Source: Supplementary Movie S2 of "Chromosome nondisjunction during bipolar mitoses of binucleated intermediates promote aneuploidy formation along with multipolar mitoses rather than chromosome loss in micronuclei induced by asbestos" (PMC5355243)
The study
The authors film cultured human bronchial epithelial (HBEC) and mesothelial (MeT5A) cells for days with chrysotile asbestos in the medium, follow individual divisions, and then count chromosomes 8 and 12 in the same cells by FISH.

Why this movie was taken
It is one of a set of example HBEC divisions; this one follows a cell that starts with one nucleus. The cells stably express H2B-GFP (green, marks chromatin and so nuclei and chromosomes), overlaid on a grey differential interference contrast image showing cell outlines. Chrysotile, if present as in the treated group, was added at 2 µg/cm² just before filming and not washed out. Single panel, ×20 objective. HBEC cells were imaged every 10 min for 48 h; this clip's time span and scale are not given, and some frames are repeated.

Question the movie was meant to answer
How does the followed cell go through division, and what cell or cells are present afterwards?

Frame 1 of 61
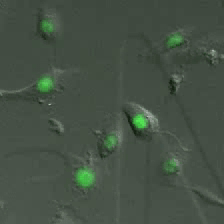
These are human bronchial epithelial cells, spread sparsely on the dish, and each one visible here holds a single nucleus. H2B-GFP is built into their nucleosomes, so it shows where the chromatin is and how tightly it is packed. In a normal division the duplicated chromosomes condense, the cell rounds up, and the spindle separates the sister chromatids. An actomyosin ring then pinches the cytoplasm and abscission cuts the last bridge, leaving two cells with one nucleus each. In other work, long asbestos fibres caught in the cleavage plane can block this last step, leaving a binucleate cell with doubled chromosome content [PMC4910772]. The experiment asks whether division ends in two cells or one, and with how many nuclei.

All seven labelled nuclei are smooth-edged and round to oval, with no condensed plate or separating chromosome sets. Most cells are flat interphase cells with barely visible margins. The central cell is the exception: it is thicker and tapered, with a thin tail, and its compact nucleus has the densest H2B-GFP signal of all, about a fifth above the next brightest. That could mean late G2 or early prophase, with the cell beginning to loosen from the dish, although a migrating cell with high reporter level would look similar. One flat cell has a notably large, bright nucleus, possibly from replicated DNA, though reporter level varies between cells. The long straight lines crossing the field could be chrysotile fibres or thin cell processes; this frame cannot settle which.

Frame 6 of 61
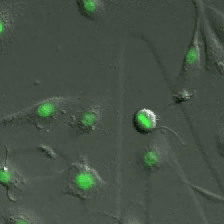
The central cell has entered mitosis and reached metaphase. It has rounded up, and its H2B-GFP chromatin has gone from a compact oval to a thick bar, then a narrower plate seen edge-on. Rounding probably reflects released adhesions and a tensed actomyosin cortex, while spindle microtubules bring the chromosomes to the equator. The thicker body and dense chromatin it had at the start were therefore probably early signs of mitotic entry.

The thin, curved tail persists through rounding and leaves the cell close to one end of the plate, near where the cleavage furrow should form. It could be a retraction fibre left by the withdrawing cell or a curly chrysotile fibre; its position matters only if it is the latter and extends inside.

Neighbouring interphase cells crawl and reshape, whereas the long straight lines stay fixed, so those are more likely fibres or marks on the dish than cell processes.

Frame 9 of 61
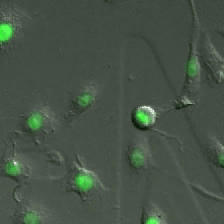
The central cell is still in metaphase: it stays rounded, and its H2B-GFP chromatin remains one plate on nearly the same axis, with no separated sister sets. The plate looks slightly broader and less even, probably from spindle rocking or tilt, though the onset of separation can't be excluded. Neighbouring cells have crawled clearly to new positions meanwhile, so real time has passed. In other cells the spindle checkpoint blocks anaphase until every kinetochore is properly attached, which may explain the hold, but without a time scale I can't call it a delay.

The tail has bent into a new shape but still meets the cell near the lower end of the plate. That flexibility fits either a retraction fibre or a curly chrysotile fibre. A second, fainter strand now links the cell to the nearby clump, possibly another retraction fibre or a fibre from the clump. Neither strand can be seen crossing the spindle.

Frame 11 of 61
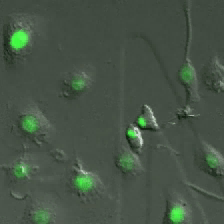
The central cell has separated its chromosomes and cleaved into two daughters, each with one small, dense H2B-GFP mass. Anaphase fell between the frames, so the checkpoint was satisfied and the metaphase hold was not a permanent arrest. The daughters lie on either side of the former plate, as expected if the actomyosin ring cut between the two chromatid sets. No chromatin bridge or lagging chromosome is visible, though small ones could be missed at this resolution.

The compact chromatin fits telophase or very early G1, before nuclei decondense and swell. Both daughters are already elongated and angular, so they are probably re-adhering and starting to spread. Their chromatin lies near the facing ends. A thin midbody bridge could still join them, so abscission is not proven and the furrow could yet regress.

The curved tail now lies apart from both daughters, which weakens the idea that it was a fibre trapped in the cleavage plane. The strand toward the clump still reaches close to the upper daughter.

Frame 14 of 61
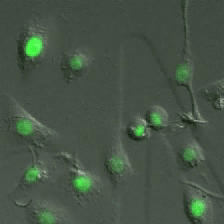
The two daughters are entering G1: they are flattening onto the dish and rebuilding interphase nuclei. Each has gone from a thick, angular body to a rounder one, probably as new adhesions form and branched actin pushes out the margin. Their H2B-GFP masses are larger and now lie nearer the cell centres. This fits chromatin decondensing inside a re-formed envelope as nuclear import resumes. The daughter nearer the clump seems slightly ahead, being flatter with a dimmer nucleus, while its sister remains thicker and more refractile.

One nucleus per cell, with a narrow waist between the bodies, argues against furrow regression so far. The cells still touch, however, so a midbody could persist and abscission remains unproven.

The strand from the clump still reaches the upper daughter's edge, without visibly hindering its spreading. The curved tail is no longer evident where it lay, so it was probably loose or has been displaced, perhaps by the neighbour that crawled in close by.

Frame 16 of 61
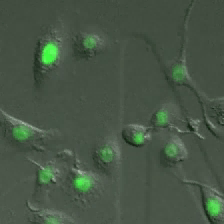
The two daughters are polarizing and crawling apart. Each extends its body away from its sister while its nucleus stays on the facing side, and the distance between their H2B-GFP masses has grown by roughly half. Rac-driven actin at the outer margins is probably pulling them apart. What such pulling does to the midbody bridge depends on the cell type: in fibroblasts traction is thought to thin and eventually break it, whereas in HeLa epithelial cells a tense bridge delays abscission, which follows when tension drops [PMC9730121]. The daughter nearer the clump remains flatter, with a broad thin margin, while its sister is still thick and refractile, so their spreading is still out of step.

The touching waist has given way to a gap crossed by a thin strand. This could be a stretched intercellular bridge, but it appears to line up with the strand running under the upper daughter to the clump, so a fibre passing along or through the cleavage site is also possible. Each daughter keeps one nucleus and no H2B-GFP thread joins them, arguing against furrow regression and a thick chromatin bridge, though abscission remains unproven.

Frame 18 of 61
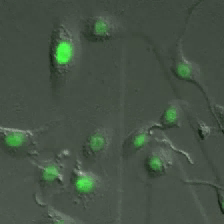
The second daughter has caught up in spreading. Its thick, refractile body is now flat with a faint margin, and its H2B-GFP nucleus is an elongated oval, probably because actin and new adhesions stretch it as the cell polarizes. The sister nearer the clump has crawled farther away, extending a thin lamella on its outer side, and the distance between the nuclei has grown by about another third. Each daughter still holds one nucleus, so furrow regression looks increasingly unlikely.

A kinked strand trails from the migrating daughter to its sister's near edge. It could be a stretched midbody bridge, a trailing retraction tail or an adhering fibre. Its slack, hooked end suggests it is not under tension, but abscission remains unproven.

The strand that reached the clump has come away and swung toward the neighbour, which crawled the same way and may have dragged it. It no longer lines up with the inter-daughter strand, weakening my idea of one fibre running through the cleavage site, unless it broke.

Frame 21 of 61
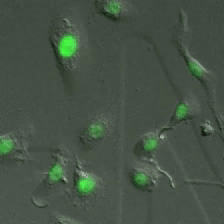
The two daughters have stopped crawling in opposite directions: both have moved the same way, so the distance between their nuclei has grown only slightly. The leading daughter, with a faint lamella in front and a body tapering behind, looks like a polarized migrating cell. Its sister follows, and its H2B-GFP nucleus has gone from a stretched oval to nearly round, probably because tension on its cytoskeleton has eased. Each daughter still has one nucleus, which further favours a two-cell outcome.

The hooked strand has travelled with the daughters, so it is carried by the cells rather than fixed to the dish. It extends from the leader's tapered rear to a small bead at the sister's edge. It could be a retraction tail or an intercellular bridge with a midbody remnant, though an attached fibre remains possible. A bridge could be towing the sister, but she may simply be migrating that way.

The other strand has moved away with the crawling neighbour, supporting the idea that the neighbour drags it.

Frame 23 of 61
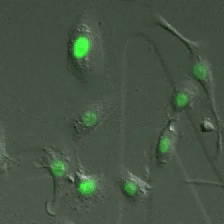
The daughters are still travelling as a loosely linked pair. The leader has crawled a little farther and its long tapered rear has shortened, so its body is broader and its H2B-GFP nucleus rounder. Its sister has swung in behind and polarized toward it: her body is now a spindle and her nucleus an oval, both pointing at the leader, while the distance between the nuclei has barely changed.

The bright bead now sits at the sister's leading tip, and the hooked strand has given way to a short, faint link to the leader's rear. The bead staying with her fits a midbody remnant, with a bridge pulling her into line, but a scrap of retraction tail or an attached fibre, with her own migration, would look similar. Abscission stays unresolved, though each daughter keeps one nucleus.

The neighbour has crawled away from the pair, and its curly strand is now bunched against its margin, further support for dragging.

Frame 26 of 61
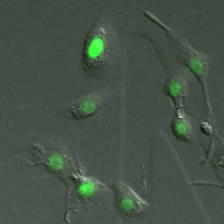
The daughters are drawing back together: the distance between their nuclei has fallen by about a sixth, the first clear decrease since they began crawling apart. Both have kept moving the same way, but the sister has moved farther, swinging to the other side of the leader's rear. Her spindle body has shortened and her H2B-GFP nucleus has rounded, while the leader has become more compact with less visible lamella. Weaker forward traction in the leader, with the sister still crawling or pulled by an elastic link, could close the gap.

The bright bead has stayed on the sister's leading edge, but two strands now run from it to the leader. A single midbody bridge would not easily look like this, so at least one strand is probably a retraction fibre, membrane process or attached fibre, possibly beside a bridge. Some connection persists, so late regression remains possible. Their cell bodies have not merged, however, and each still has one nucleus.

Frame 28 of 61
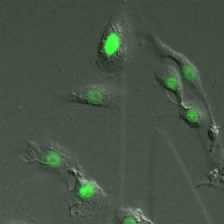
The leader has repolarized: it has gone from compact to a broad-fronted cell with a long tapered rear, probably with actin protrusion in front and myosin contraction behind. The sister has moved farther, continuing to swing the same way around the leader's rear, so the pair's axis has tilted. The distance between their nuclei has barely fallen, so the approach has slowed rather than become fusion.

Of the two strands I described, one has thickened into the leader's tapered rear and meets the bright, now bent, bead at the sister's near edge. The other is a thin, bowed loop, apparently slack; it may be a membrane process or retraction fibre, or an attached chrysotile fibre. The tapered rear reaching the bead would fit a midbody bridge under traction, but simple cell contact would look similar. Each daughter keeps one nucleus and a separate body, so regression has not occurred, though abscission remains unproven.

An elongated neighbour has shifted alongside the leader and could now influence its path by contact.

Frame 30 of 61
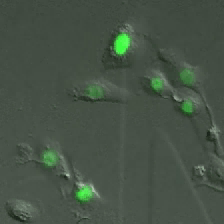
The daughters are still moving as a linked pair: the leader has crawled away from the elongated neighbour, and the sister has followed, so the pair's axis has tilted further. The distance between their H2B-GFP nuclei is nearly unchanged, so the approach noted earlier has stalled rather than led to fusion. The sister has spread a broad, thin lamella toward the neighbour's rear, probably by branched actin growth, so she seems to be migrating actively rather than only being towed.

The bright, bent bead keeps its place at the sister's edge, where the leader's tapered rear ends. This persistence fits a midbody or its remnant, though a membrane fold at a cell contact would look similar. The bowed loop has shrunk to a short strand along the leader's margin, as a retracting membrane process might; an attached fibre could also have been displaced. Each daughter keeps one nucleus, with abscission unproven.

The neighbour has flattened and its front has thinned, so the leader's departure could reflect contact inhibition of locomotion.

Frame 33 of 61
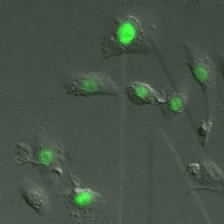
The daughters are still migrating as a linked pair: both have moved away from the elongated neighbour, the leader faster, while that neighbour has crawled the opposite way. This supports contact inhibition of locomotion, though independent steering could look the same. The sister has withdrawn the broad lamella that faced the neighbour and become compact, with a round nucleus, probably because Rac-driven protrusion there has given way to contraction. The leader is also more compact and thicker-edged as it nears another flat cell.

The distance between their nuclei has barely changed even as the pair's axis swung, as expected if a link holds them together. The bright bead still lies between them, now joined to the sister by a visible narrow neck. That favours a persistent midbody bridge over a simple membrane fold, though a retraction fibre or asbestos fibre remains possible.

Each daughter keeps one nucleus, so there are two cells, with no regression but abscission unproven.

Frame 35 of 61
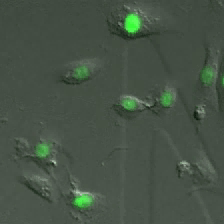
The daughters are still migrating as a pair, but the leader has turned. It approached the flat cell ahead, and now the two have moved off in diverging directions, with the flat cell also withdrawing the broad tapered edge that faced the leader. No contact was visible, so contact inhibition is only one possible reason; independent steering is another.

The sister has resumed spreading: her H2B-GFP nucleus has gone from round to oval, and a thin margin has formed on her outer side, while a rough, ruffled process faces the leader. Renewed actin protrusion probably drives this. The distance between nuclei has grown only slightly as the pair's axis swung.

The bead is less distinct, and the leader's rear meets the sister's process where a thin strand crosses and runs past both. My neck-like midbody bridge is therefore less secure; overlapping processes, a retraction fibre or an attached asbestos fibre fit too. A separate curly strand now lies free on the dish, touching neither daughter. Each daughter keeps one nucleus, with abscission unproven.

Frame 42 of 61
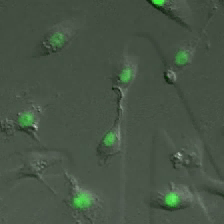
The daughters have stopped travelling as leader and follower and are pulling apart. After first holding their distance while the pair's axis swung, they polarized in opposite directions, and the gap between their nuclei has grown by about three quarters, mostly late in the interval. Each H2B-GFP nucleus sits in a cell body with a spreading outer margin, so actin-driven traction is probably stretching the link.

That link has lengthened into a thin strand, smooth where it tapers from the leader and kinked and knobbly toward the sister, with a hook at her rear. Such lengthening favours a membrane process, a midbody bridge or a retraction tail over a rigid fibre alone, though a fibre could lie inside or along it. My idea that the link fixed their spacing now looks too strong.

The leader has also crawled onto the loose curly strand, which probably caught at its front. Two mononucleate cells remain, farther from fusion than before, but still joined, so abscission is unproven.

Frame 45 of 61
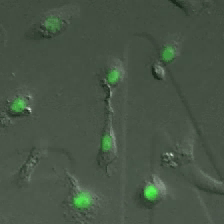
The separation of the daughters has nearly stalled under what looks like tension: the gap between their nuclei has grown by only a few percent, while neighbours have crawled much farther. The leader has narrowed from a broad body to a teardrop, and its H2B-GFP nucleus has stretched into a slim oval aligned with the link. Pulling between its front adhesions and the link, carried through the actin cytoskeleton, probably causes this. The sister has crawled sideways, bringing the link nearly into line with the leader.

The link's smooth part, which tapers from the leader, has lengthened, while the knobbly, hooked part has moved with the sister and not stretched. The leader's side therefore behaves like extensible cytoplasm, such as a retraction tail. The sister's side could be a coiled bridge remnant or an attached chrysotile fibre.

The loose strand remains at the leader's front, apparently partly overlapped by the cell. Each daughter still has one nucleus, but abscission remains unproven.

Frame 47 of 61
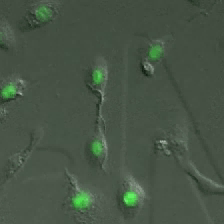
The daughters are still pulling against their link, and the gap between their nuclei has grown by a further tenth or less. Both have also shifted sideways together, past the fixed lines on the dish. The sister now takes more of the load: her body has drawn out into a taper that runs into the link, and her H2B-GFP nucleus has narrowed along the same axis. The leader's nucleus has become slightly broader and its spread front has shrunk to a narrow tip, probably because its front adhesions are weakening.

The knobbly part has become smoother and straighter, apart from the hook by the sister, so I was too quick to call her side inextensible. Near the leader the link now splits into its tapered rear and a thin separate thread along the cell's flank. That favours two structures, perhaps a membrane tether with a chrysotile fibre alongside, though two membrane processes would fit.

Each daughter keeps one nucleus. No H2B-GFP is visible in the link, which argues against a thick chromatin bridge; abscission remains unproven.

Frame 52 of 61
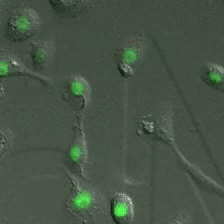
The tension between the daughters has eased. They first drifted sideways together at a fixed spacing, then the gap between their nuclei fell by about a tenth, mainly because the sister moved toward the leader. Her narrow front has drawn in, her body is now a rounded crescent, and her H2B-GFP nucleus has gone from oval to nearly round, as expected if her front adhesions let go. The leader stays drawn out, and its tip now lies by a neighbour's process.

The smooth link has become a short curved hook at the sister's rear and a fainter, knobbly strand on the leader's rear, with little visible between them. The link may have parted, which could be late abscission or the rupture of a retraction tail. But a severed tether alone would not draw the sister closer, so front release with a slackened link is also plausible; an attached asbestos fibre could remain in either piece.

Each daughter keeps one nucleus and a separate body, so this approach is not regression.

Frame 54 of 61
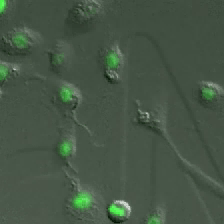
The tie between the daughters now appears to have given way. The knobbly strand no longer runs along the leader's rear: a wavy strand hangs from the hook at the sister's rear, curving past the leader to an apparently free end. Meanwhile the leader's long taper has withdrawn into a shorter, compact body with a faint margin toward the sister. This supports the parting suggested earlier, and the sister kept most of the visible strand. It could be a severed midbody bridge or tail, but its length and persistent shape also fit a chrysotile fibre she carries, so late abscission is likely rather than proven.

The gap between their nuclei has nonetheless fallen by about a sixth as both moved sideways, probably through independent crawling and the leader's recoil. Two separate mononucleate cells remain.

Nearby, another cell has rounded up and aligned its chromosomes into a plate. Its earlier compact, bright chromatin probably marked mitotic entry.

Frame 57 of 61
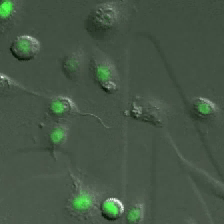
The daughters have crawled toward each other, nearly halving the gap between their nuclei, although no visible tether now joins them. The strand has swung around with the sister and points away from the leader, its far end apparently free. That strengthens the case that the tie parted, so this approach is probably migration rather than elastic pull.

The strand merges with the sister's curved, tapered rear and keeps its wavy form as she moves. It could be a retraction tail or midbody remnant, or a chrysotile fibre partly taken up by her. Both H2B-GFP nuclei are round and separate, one per daughter. The bodies' margins may touch, but contact alone is not regression, and two mononucleate cells remain the best reading.

The nearby mitotic cell still holds a single chromosome plate, now tilted, so anaphase has not visibly begun. Another neighbour has rounded up with dim chromatin and no plate; this could be mitotic entry or loss of adhesion.

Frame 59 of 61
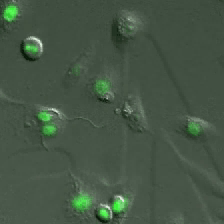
The daughters may be becoming one cell again: their H2B-GFP nuclei have halved their spacing once more and now lie almost touching, with no clear cell border between them. One bright, curved edge, which runs into the wavy strand, appears to enclose the area around both nuclei. If an open intercellular bridge persisted, its widening could let the two cytoplasms rejoin, a late cytokinesis regression giving a binucleate cell. The daughters could equally be overlapping, since such thin margins are hard to see. Two separate cells is therefore no longer the secure reading, and my inference that the tie parted may have been wrong: the free strand need not have been the only connection. It keeps its form and could still be a chrysotile fibre or a retraction tail.

Nearby, the mitotic cell has passed anaphase and cleaved into two round daughters, each with dense chromatin. The other rounded neighbour now has a metaphase plate, confirming mitotic entry.

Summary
A human bronchial epithelial cell divides by condensing and aligning its duplicated chromosomes, separating them with the spindle, cleaving with an actomyosin ring and finally cutting the intercellular bridge. Elapsed times are not given, so I use frame numbers; the 61 frames hold only 25 distinct images. The followed cell started with one nucleus (frame 1), rounded up with its H2B-GFP chromatin in a metaphase plate (frames 6 to 9), and by frame 11 had cleaved into two daughters with one chromatin mass each. Both flattened and rebuilt interphase nuclei (frames 14 to 18), then crawled as a pair with strands between them (frames 21 to 35). They pulled apart, stretching the link while their nuclei elongated (frames 42 to 47). The visible link then slackened and appeared to part (frames 52 to 54), but the daughters came back together (frame 57). By frame 59 two separate nuclei lay almost touching within what looks like one outline. This could be late cytokinesis regression through a still-open bridge, although overlap of two thin cells would look similar.

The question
The movie answers this largely. The mononucleate cell aligned and separated its chromosomes into two sets and cleaved (frames 6 to 11), with no sign of a metaphase delay: its plate lasted two distinct images, as did the plate of a neighbour. Two mononucleate bodies with no visible chromatin bridge then lasted for most of the movie (frames 11 to 57). In frame 59 both nuclei lie side by side with no clear border between them, so my best reading from the frames is one binucleate cell, held with moderate confidence. It agrees with the authors' caption for Movie S2, probably this file: cytokinesis failure in a bipolar mitosis, generating one binucleated cell.

Abscission was never demonstrated, which leaves regression through an open bridge possible. Fusion after the bridge had been cut, or two overlapping daughters, cannot be excluded. In an earlier chrysotile study of two other human cell lines, about a fifth of mitoses regressed to one cell, and some daughters fused after their bridge had apparently resolved [PMC4891019]. Fibres were often seen in the bridges there, but no strand here was identified as a fibre, so a role for chrysotile in this division cannot be judged.

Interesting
The daughters spread, migrated and separated widely before apparently rejoining (frames 16 to 59). Their link stayed visible for about 16 distinct images after cleavage, against about four in the authors' example of a normal division, although the image spacing of the two clips may differ. A bridge might therefore stay open well into interphase. If each distinct image is one 10-minute acquisition, the nuclei came together a little over three hours after cleavage. I am moderately sure of the rejoining, less of its mechanism. A membrane marker with midbody and ESCRT-III labels, plus photoactivation of a cytoplasmic protein in one daughter, would separate regression from overlap or fusion.

The daughters' nuclei elongated in turn while the link was stretched (frames 45 to 47), and the sister's rounded when it slackened (frame 52). Tether tension may be transmitted to the nucleus. In HeLa cells tension on the bridge itself delays abscission [PMC9730121], so prolonged pulling could have kept this bridge open. I am fairly sure of the shape change, unsure of the cause. Laser-cutting the link while tracking recoil and nuclear shape would test it.

The wavy strand travelled with the sister and kept its form (frames 54 to 59). It could be a chrysotile fibre partly taken up, or a stable retraction tail or bridge remnant. My confidence in any identity is low. Correlative electron microscopy with elemental analysis, or fluorescently labelled chrysotile with a membrane dye, would decide.

